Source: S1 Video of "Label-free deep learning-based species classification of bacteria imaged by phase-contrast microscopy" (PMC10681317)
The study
The authors load a mixture of four bacterial species into a microfluidic chip, film single traps by phase contrast (100x oil objective, 37 °C pre-culture in Mueller-Hinton medium), and test whether neural networks can tell the species apart without stain. Species labels come from fluorescent probes applied after filming.

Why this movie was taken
It is the example for Enterococcus faecalis (strain ATCC 51299), a coccus, in one trap. There is no fluorescence here: the colours are false colours of the phase-contrast image. The side-by-side panels appear to be the same trap downsampled to different resolutions, coarsest (3 pixels wide in the paper's series) at left and finest (52 pixels wide) at right; the layout is not explained in the caption. Frames were taken every 2 min for about 1 h; short series were padded by repeating the last frame. No scale bar; the original images had 33 pixels/µm. Whether this trap received antibiotic is not stated.

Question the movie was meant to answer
What can be seen of the cells and of any change over time in the trap, and how does this depend on image resolution?

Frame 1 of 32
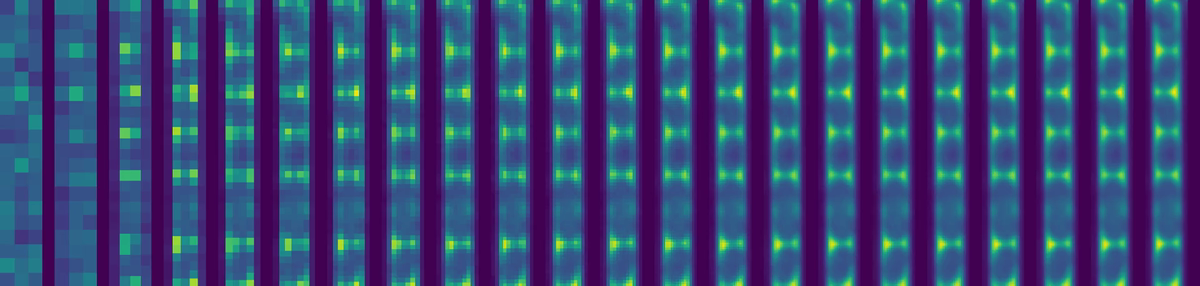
Enterococcus faecalis cells are stacked in single file in a narrow trap. In mother-machine chips of this kind the oldest cell sits at the closed upper end, behind a small stop, and growth pushes its descendants down and out of the open end [PMC12416834]. This non-motile, Gram-positive ovococcus is known to insert new wall at midcell, pushing older wall outward [PMC10107303], with FtsZ guiding the site. The new wall closes as a septum and is split into two rounded poles. Because successive division planes lie roughly parallel, sisters tend to form pairs and short chains.

Here the dense cytoplasm gives the darker bodies, and the bright bow-ties mark junctions where curved poles meet and leave medium-filled corners against the trap walls. Most bodies are short and of similar length. One, second from the bottom among the complete bodies, is about 1.7 times longer, with faint paired brightening at its middle. It is probably a cell in early constriction, or two sisters not yet separated, so the column seems to be out of step in its division cycle. A single frame cannot show whether the cells are growing.

The series will test whether elongation, constriction and separation can be followed, and how much resolution that takes. The leftmost panel shows no pattern that matches the cells. The next already registers the junctions as faint blocks, intermediate ones recover the junctions, and only finer ones show rounded poles and the faint midcell mark.

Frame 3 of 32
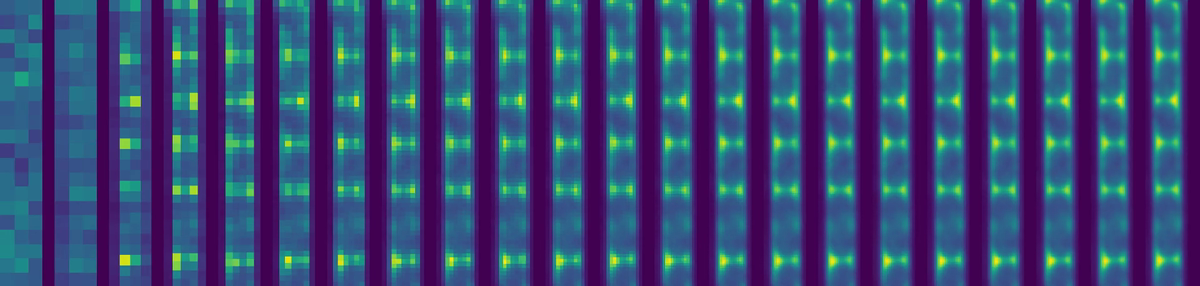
The cells are growing, and each one pushes its neighbours along the trap. The junctions all move the same way, toward the lower end. The shift is smallest near the top and about four times larger near the bottom, so elongation adds up along the file; simple sliding would move every junction equally. The lowest junction has left the view.

Over about 4 min, the column between the first and fifth junctions lengthens by roughly 6–7%. If sustained, that is a doubling time of about 40–50 min, although two intervals make this only a rough estimate. The cells are therefore active, which argues against strong growth inhibition so far but does not rule out antibiotic. Their lengthening probably reflects midcell peptidoglycan insertion.

The gain is uneven: the three short cells lengthen by about 6–10%, the long cell by only about 3%. Its faint midline mark travels with it without clearly strengthening, as expected for a feature of the cell, so both its growth and its constriction look slow. No separation is seen. The leftmost panel flickers without relation to the cells, and the next one is too coarse for so small a shift.

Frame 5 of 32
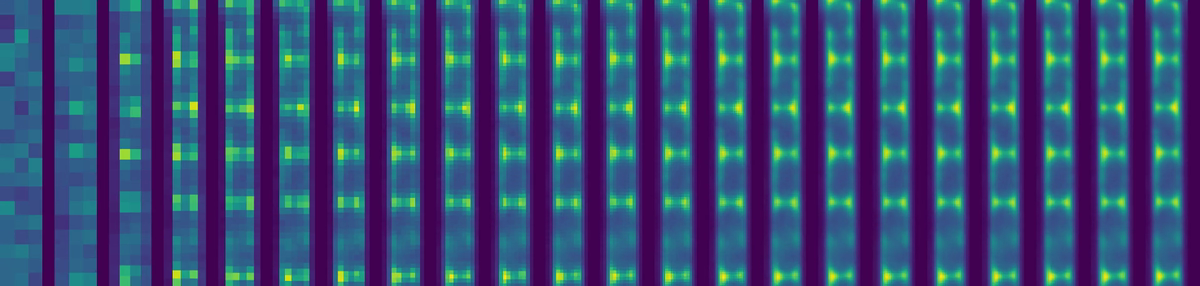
The cells keep elongating at a nearly steady pace, so the file still lengthens from within. Over these 4 min the topmost clear junction shifts least and the lowest about four to five times as far, and the column between them gains another 5–6%. That fits a doubling time of about 45–55 min, close to the earlier estimate, with no sign of slowing. All four complete cells contribute, which argues against one cell doing all the growing.

The long cell's faint paired mark stays near its middle as both halves lengthen, but it remains much weaker than a junction. Wall is probably being added in both halves, or flanking a shallow constriction, while splitting of the septum lags behind. A similar faint pair may be emerging midway along the top cell, perhaps an early division site; later frames must confirm it. No cell has separated.

The third-coarsest panel follows junctions only in jumps and shows neither midcell mark.

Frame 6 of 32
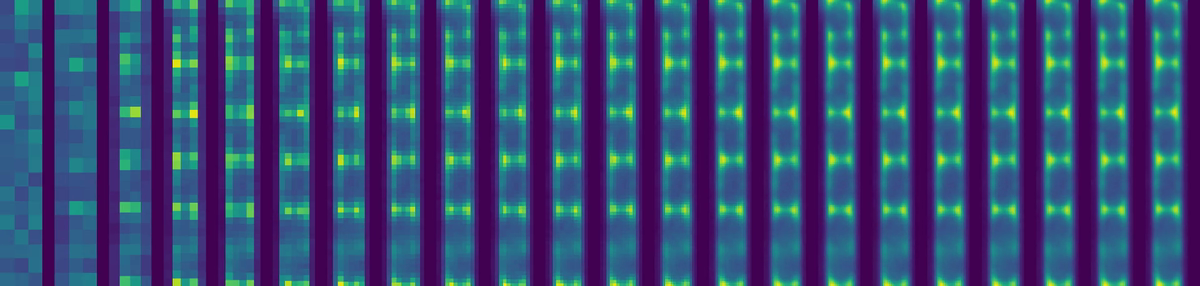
The top cell's division site begins to develop. The faint pair across its middle brightens on both sides within 2 min, and the band between the spots lightens too, while the pair moves down with the cell as it lengthens. That supports a real early division site, probably where septal wall is beginning to pinch inward, though it is still well short of a junction. The long cell's midline mark travels along and changes much less.

The cells go on growing and pushing the file toward its lower end, with no separation in these 2 min. Every clear junction moves the same way, the lower ones farther than the upper ones, so elongation within the cells still adds up. One interval is too short to refine the doubling time, especially as the lowest junction is now cut by the edge of the view, but nothing suggests a stall.

In the third-coarsest panel, junctions abruptly sharpen or spread while finer panels show them little changed. That reflects how poles fall across large pixels, and should not be read as septa opening or closing.

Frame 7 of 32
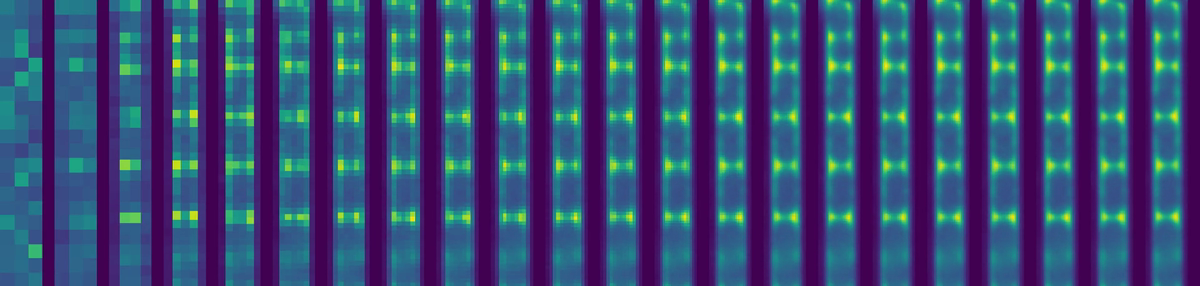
The top cell's division site has advanced. The faint pair across its middle is now much brighter, and the band between its spots reaches a little over half of a junction's brightness. The long cell's midline mark stays faint, so a general focus change is unlikely. The envelope is probably pinching in at the division plane, leaving medium-filled notches along the trap walls as new poles start to form. In *E. faecalis*, the hydrolase AtlA plays the main part in splitting the septum and freeing daughters [PMC9108991], but these frames cannot tell an early split from deeper constriction. The mark is still weaker than an established junction, so separation is not shown, and it must persist to be confirmed.

Growth continues: the lowest clear junction moves about twice as far as the one just below the dividing cell. The long cell's lower end has left the view, so its full length can no longer be followed.

Even the third-coarsest panel registers this constriction, as a single bright block, but it cannot be told there from a junction. Recognising division takes finer sampling than detecting that something has changed.

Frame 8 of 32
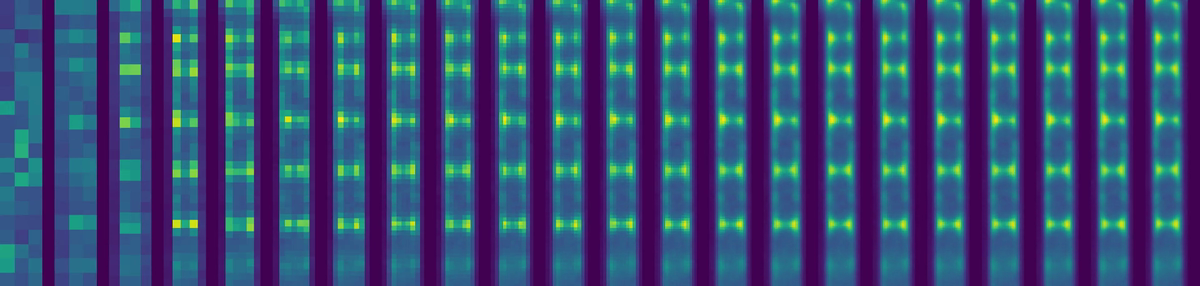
The top cell is still dividing, and its constriction goes on deepening. The paired brightening at its middle strengthens again and remains level across the cell, and the band between the spots rises to about 70% of a junction's brightness, so it is not a passing flicker. Inward growth of the envelope is probably opening medium-filled notches there and rounding the two new poles, but established junctions are still stronger and separation is not shown.

The file keeps growing. The division site moves very little while the junction just below it moves clearly down, so the lower daughter half is lengthening even as the site constricts, as expected if wall is also added beside the septum. The lowest junction moves farthest. The stretch from the division site to that junction gains about 3% in 2 min, in line with earlier estimates and with no sign of arrest. The long cell's midline mark stays faint, although that cell is probably the longest in the file.

The third-coarsest panel keeps the site as a single block, which cannot be told from a junction.

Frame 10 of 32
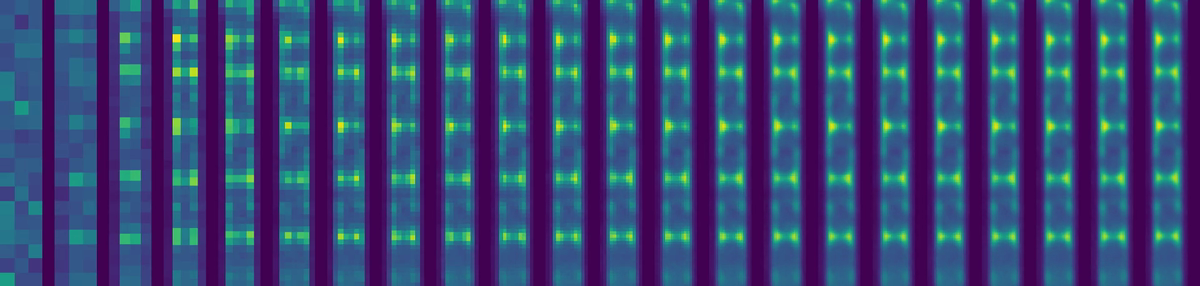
Another cell now seems to be starting to divide. In the cell just above the lowest clear junction, diffuse brightening along the trap walls has gathered into a compact pair midway between its poles, and it holds as the cell moves down. It is the longest cell with both ends in view and gained about 7%, against about 4–5% for the two above. Its envelope is probably beginning to notch where FtsZ-guided septal wall forms. The next cell up has only staggered, diffuse brightening, so the cells are not in step.

Near the top, the earlier division site advances. The band between its spots has brightened to about 85% of a junction's, and its brighter side now rivals the established junctions, while the other side fades a little. An established junction lower down is just as lopsided, so the imbalance may reflect how the poles sit in the trap. The two halves are close to meeting as rounded poles, but separation remains unproven.

The file from that site to the lowest clear junction gains 5–6% in 4 min, still a doubling time near 50 min. Only the finer panels resolve the new midcell pair clearly.

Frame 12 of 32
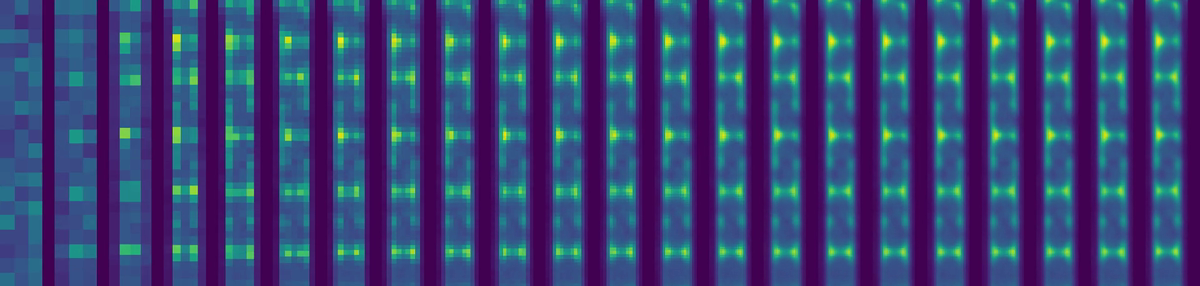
The top cell's older division site now looks like an established junction across the middle of the trap: the band between its spots, which was still fainter 4 min ago, matches theirs. The constriction there has probably drawn in fully, leaving two rounded poles face to face, one the end of the top cell and the other of a new short body. It remains lopsided, but so do neighbouring junctions. Phase contrast cannot tell a closed septum from split daughters.

The cells keep elongating, and the file lengthens from within. That site barely moves, while the lowest clear junction travels several times as far, and the stretch between them gains about 7% in 4 min. That suggests a doubling time just over 40 min, shorter than the last estimate but within measuring error, so there is no sign of arrest.

The newer midcell pair stays halfway between its poles as the cell grows, with both sides now level. Persistence supports a true division plane, but it has hardly brightened, so constriction is slow or still shallow. The cell above grew faster, and its staggered wall brightening is drawing toward its middle, possibly the next site. The third-coarsest panel still misses the newer midcell pair.

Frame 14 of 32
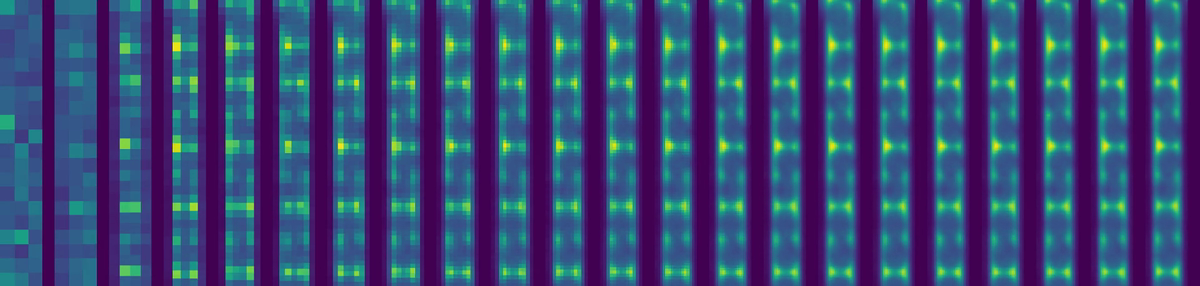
Division sites now show in three neighbouring cells. In the cell above the lowest junction, the midcell pair brightens modestly but progressively, a first sign that this constriction is deepening. The staggered wall brightening in the next cell up has drawn into a more level pair midway between its poles, which supports the earlier guess of a site there. The cell above that shows the same gathering at its middle. Septal synthesis is probably beginning to notch the envelope in all three, but every pair is far weaker than a junction and no separation is visible.

These cells have similar lengths and each gains about 7–9%, so they are closer to being in step than I suggested earlier. The much shorter body at the top of this stretch shows no midcell pair, as expected for a younger cell.

The stretch from the older site to the lowest junction gains about 7–8% in 4 min, a doubling time near 40 min with no sign of arrest. The older site stays lopsided and as bright as a junction. The third-coarsest panel registers the new pairs only as slight brightening.

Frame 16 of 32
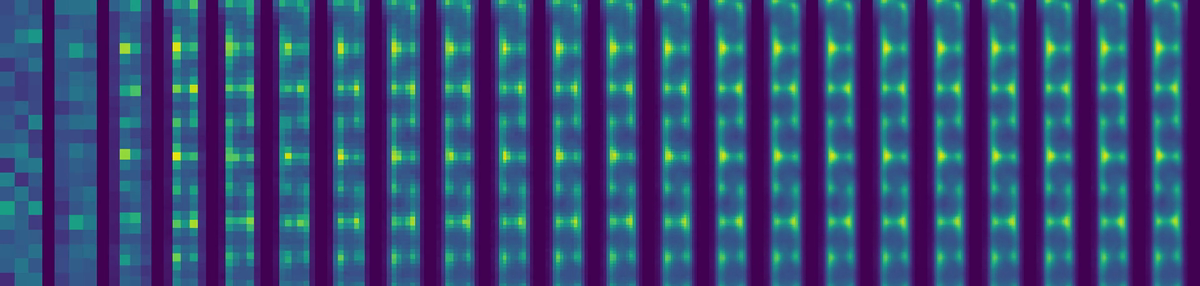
The three neighbouring cells keep elongating while their constrictions deepen together. Each midcell pair is brighter and more compact than 4 min ago, and the band between the paired spots, almost as dark as cytoplasm before, has lightened to roughly 30–40% of a junction's brightness. The change is strongest in the cell now at the lower edge and weakest in the one above it. Septal growth is probably drawing the envelope inward all round, but these sites are still far from junctions and no separation is shown. Each stays near mid-length as the cells move down.

The two cells still fully in view gain about 7–9%, and the short body above them about 6–7%. The stretch from the older site to the lowest junction still in view lengthens by about 8%, a doubling time of 35–40 min. Successive estimates have shortened since about 50 min, which may mean growth is speeding up, though each step is within error. Growth has pushed the previous lowest junction out of view.

The older site remains lopsided and as bright as a junction, with nothing left to change visibly. The fourth-coarsest panel registers the new sites only as dim blocks.

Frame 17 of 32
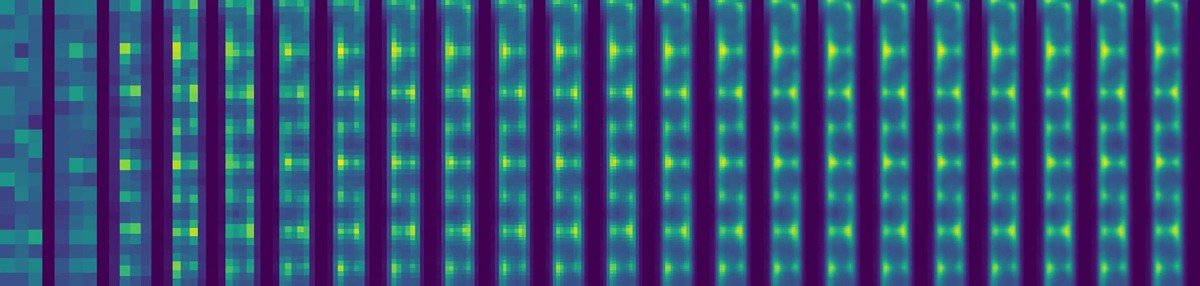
The three neighbouring cells constrict together, and quickly, while still elongating. Within 2 min the band between each pair of spots rises from about 30–40% to about 50–60% of a junction's brightness, and the spots strengthen with it, so each cell reads more as two rounded halves. Septal wall is probably still growing inward and deepening the notches at the trap walls. The established junctions do not brighten in step, so a general change of focus or display is an unlikely cause. Every site is still weaker than those junctions, so no daughters have visibly separated.

The upper of the two complete cells gains about 3% in these 2 min and the lower about 5%, with the midcell sites staying near halfway. The difference is small enough to be measurement error. The stretch from the older site to the lowest full junction gains about 4%, consistent with the recent 35–40 min doubling time, though one interval cannot show further acceleration. Nothing suggests arrest. The older site remains lopsided.

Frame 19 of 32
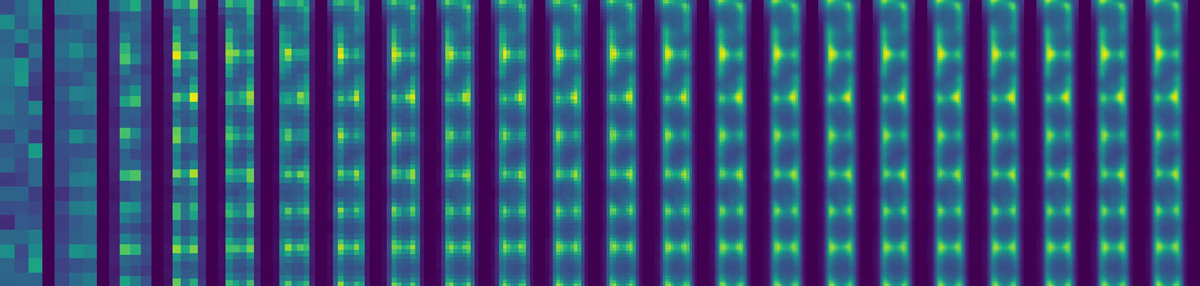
The two neighbouring cells still fully in view are nearer to becoming pairs of daughters. Their midcell pairs brighten over both intervals, and the band between the spots reaches about three quarters of a junction's brightness in both. In the lower cell the pair also changes from staggered to level, so it now approaches a junction in appearance. Septal wall is probably deepening the constriction, but a closed septum or split daughters cannot be told apart here.

The junction between these cells loses its strong brightness on one side, evens out, then becomes brighter on the other. The poles have probably shifted or tilted in the trap, which supports reading lopsidedness as cell position rather than division stage.

The two cells gain about 8% and 7% in 4 min, with their sites still halfway, and the short body above about 5%. The stretch from the older site to the lowest full junction gains about 7%, a doubling time near 40 min, with no arrest. The third-coarsest panel now registers the upper new site as a block.

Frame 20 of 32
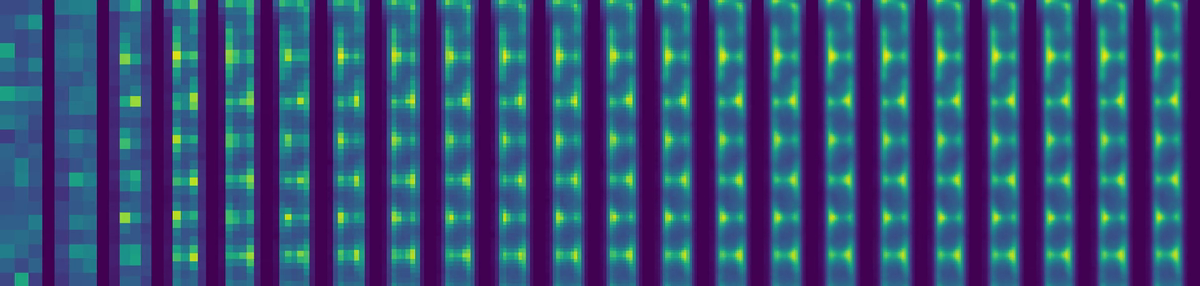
The two cells still fully in view now behave more like linked pairs of daughters. The lower cell's midcell mark, level 2 min ago, has become brighter on one side, and the band across it nears junction brightness. The upper cell's mark strengthens on the same side and now rivals its neighbouring junctions. Bright sides alternate down the file from the junction below the short body, at division sites and junctions alike. Growth squeezed between the walls has probably tilted the short bodies into a slight zigzag, opening medium-filled corners on alternate sides. If so, the constrictions bend like junctions, as expected where the septum is nearly complete or splitting starts on one side. Uneven splitting without tilt could look similar, and full separation is not shown.

Both cells keep lengthening, by roughly 2–3%, with their sites near halfway. The stretch from the older site to the lowest full junction gains about 3%, slightly less than recently, but one interval cannot establish slowing.

The third-coarsest panel now shows the lower site as a block brighter than the two junctions flanking it, so brightness there cannot rank division stage.

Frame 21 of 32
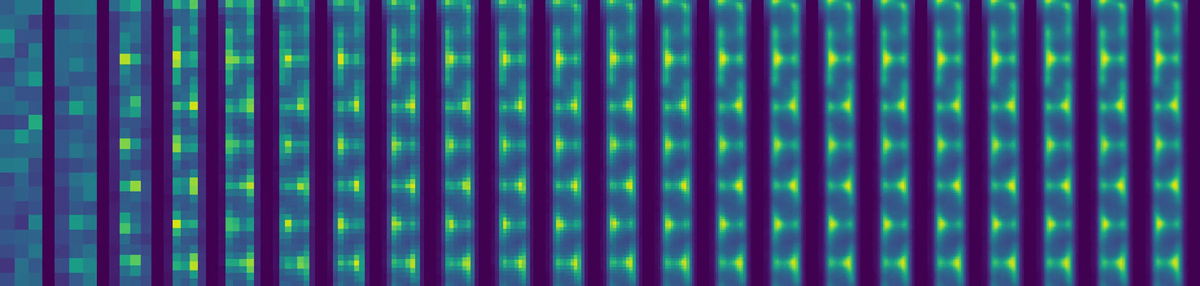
The two dividing cells hold their zigzag, which supports a real change in how the bodies sit. The bright side still alternates from one site to the next, and the dark bodies between them look slightly oblique, with brightening tapering along opposite walls. Passing flicker would be unlikely to repeat that pattern. Each daughter half is probably pivoting a little at its midcell, so the constriction behaves much like a junction between poles. The band across each midcell mark also brightens a last step: the lower cell's now equals a junction and the upper cell's is about 90% of one. Both constrictions have therefore probably drawn in almost fully, about 14 min after the pairs were first faint. That suits a nearly complete or partly split septum, but full separation is still not shown.

The upper cell lengthens by only about 1% and the lower by about 3%, with the sites still near halfway. The stretch from the older site to the lowest full junction gains a little under 3% again. Over 4 min that gives a doubling time near 50 min, against about 40 min before. Growth may be easing, or tilted bodies may simply look shorter along the trap.

In the third-coarsest panel the lower site's block dims although the finer panels show little change, so sampling drives that difference.

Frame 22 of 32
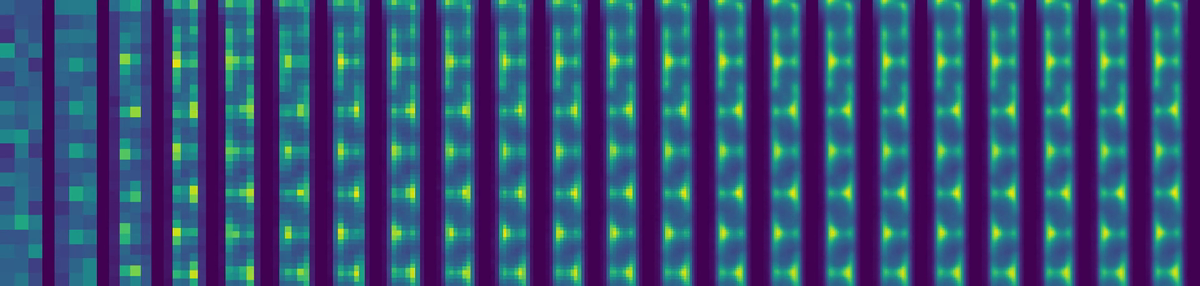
The column regains its earlier pace of elongation while the cells keep their zigzag, which weakens my earlier suggestion that growth was easing. The stretch from the older site to the lowest full junction gains about 3.5% in 2 min, after two intervals just under 3%. The three together give a doubling time near 45 min, with no sign of arrest. The earlier dip may have been measurement error, or lengthening hidden as the bodies tilted.

Both dividing cells contribute, the upper one by about 4% and the lower by about 3%, and their daughter halves lengthen with the sites near halfway. Wall synthesis therefore probably continues beside the septa. The midcell marks stay lopsided and no longer strengthen, being already close to junction brightness, so full separation remains unproven.

At the closed end, the top cell again carries a faint pair about midway along its length, above the older site. It is more level than 2 min ago as its weaker side brightens, and may be the start of a second division of that cell.

In the third-coarsest panel, the junction below the short body brightens abruptly although finer panels show it nearly unchanged, again a sampling effect.

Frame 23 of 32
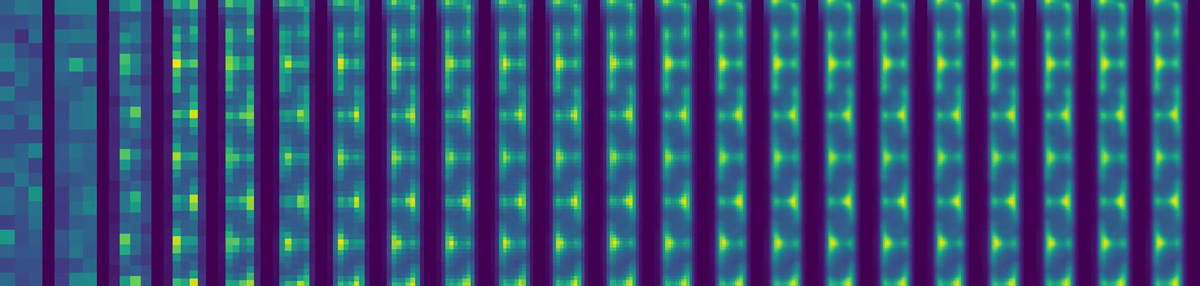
The cells keep elongating, at least as fast as before. The older site and the junction below the short body move down slightly, while sites farther along move progressively more. The lowest full junction has reached the edge of the view, so I measure from the older site to the lower cell's midcell mark. That stretch gains about 4–5% in 2 min. With the interval before, the doubling time is near 35 min, supporting the view that the earlier dip was not lasting slowing.

The upper dividing cell gains about 5%, and its two halves lengthen almost equally, with about 4% in the adjoining half of the lower cell. Wall is therefore probably being added within each daughter half rather than on one side of the septum. The short body also gains about 4–5% and shows no clear midcell pair.

The zigzag persists. The two lower midcell marks remain lopsided at junction brightness, so septum completion or splitting may be proceeding without changing the outline, and separation remains unproven. In the top cell the new pair midway along brightens slightly on both sides, which supports an early division site there.

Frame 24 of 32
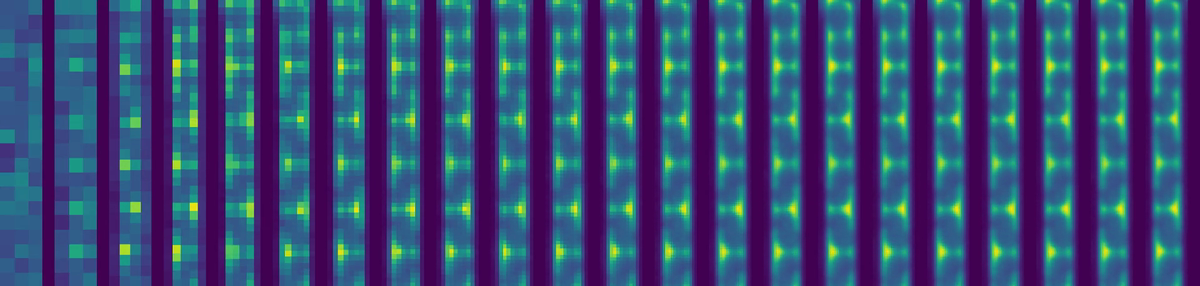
The top cell is dividing again. The pair midway along it, above the older site, brightens on both sides, and the band between the spots rises to about half of a junction's brightness. Septal growth is probably notching the envelope there. The cell is now as long as it was when its first constriction had reached this stage, about 34 min ago, so this is its second round within the movie.

The cells keep lengthening. The shift grows site by site, and at the lower cell's midcell mark is over three times that at the older site; the stretch between them gains about 3–4% in 2 min. That is a doubling time near 40 min, with no sign of arrest. The short body gains about 4% and still shows no clear midcell pair.

The halves of the two dividing cells gain about 3–4%, and each is now at least 80% as long as the short body. They are therefore growing much like young cells, probably by adding wall within each, while the septum between them finishes closing or splits. Those midcell marks keep their strength and lopsidedness and the zigzag holds, so separation remains unproven.

In the third-coarsest panel the lower site brightens again, with no matching change in finer ones.

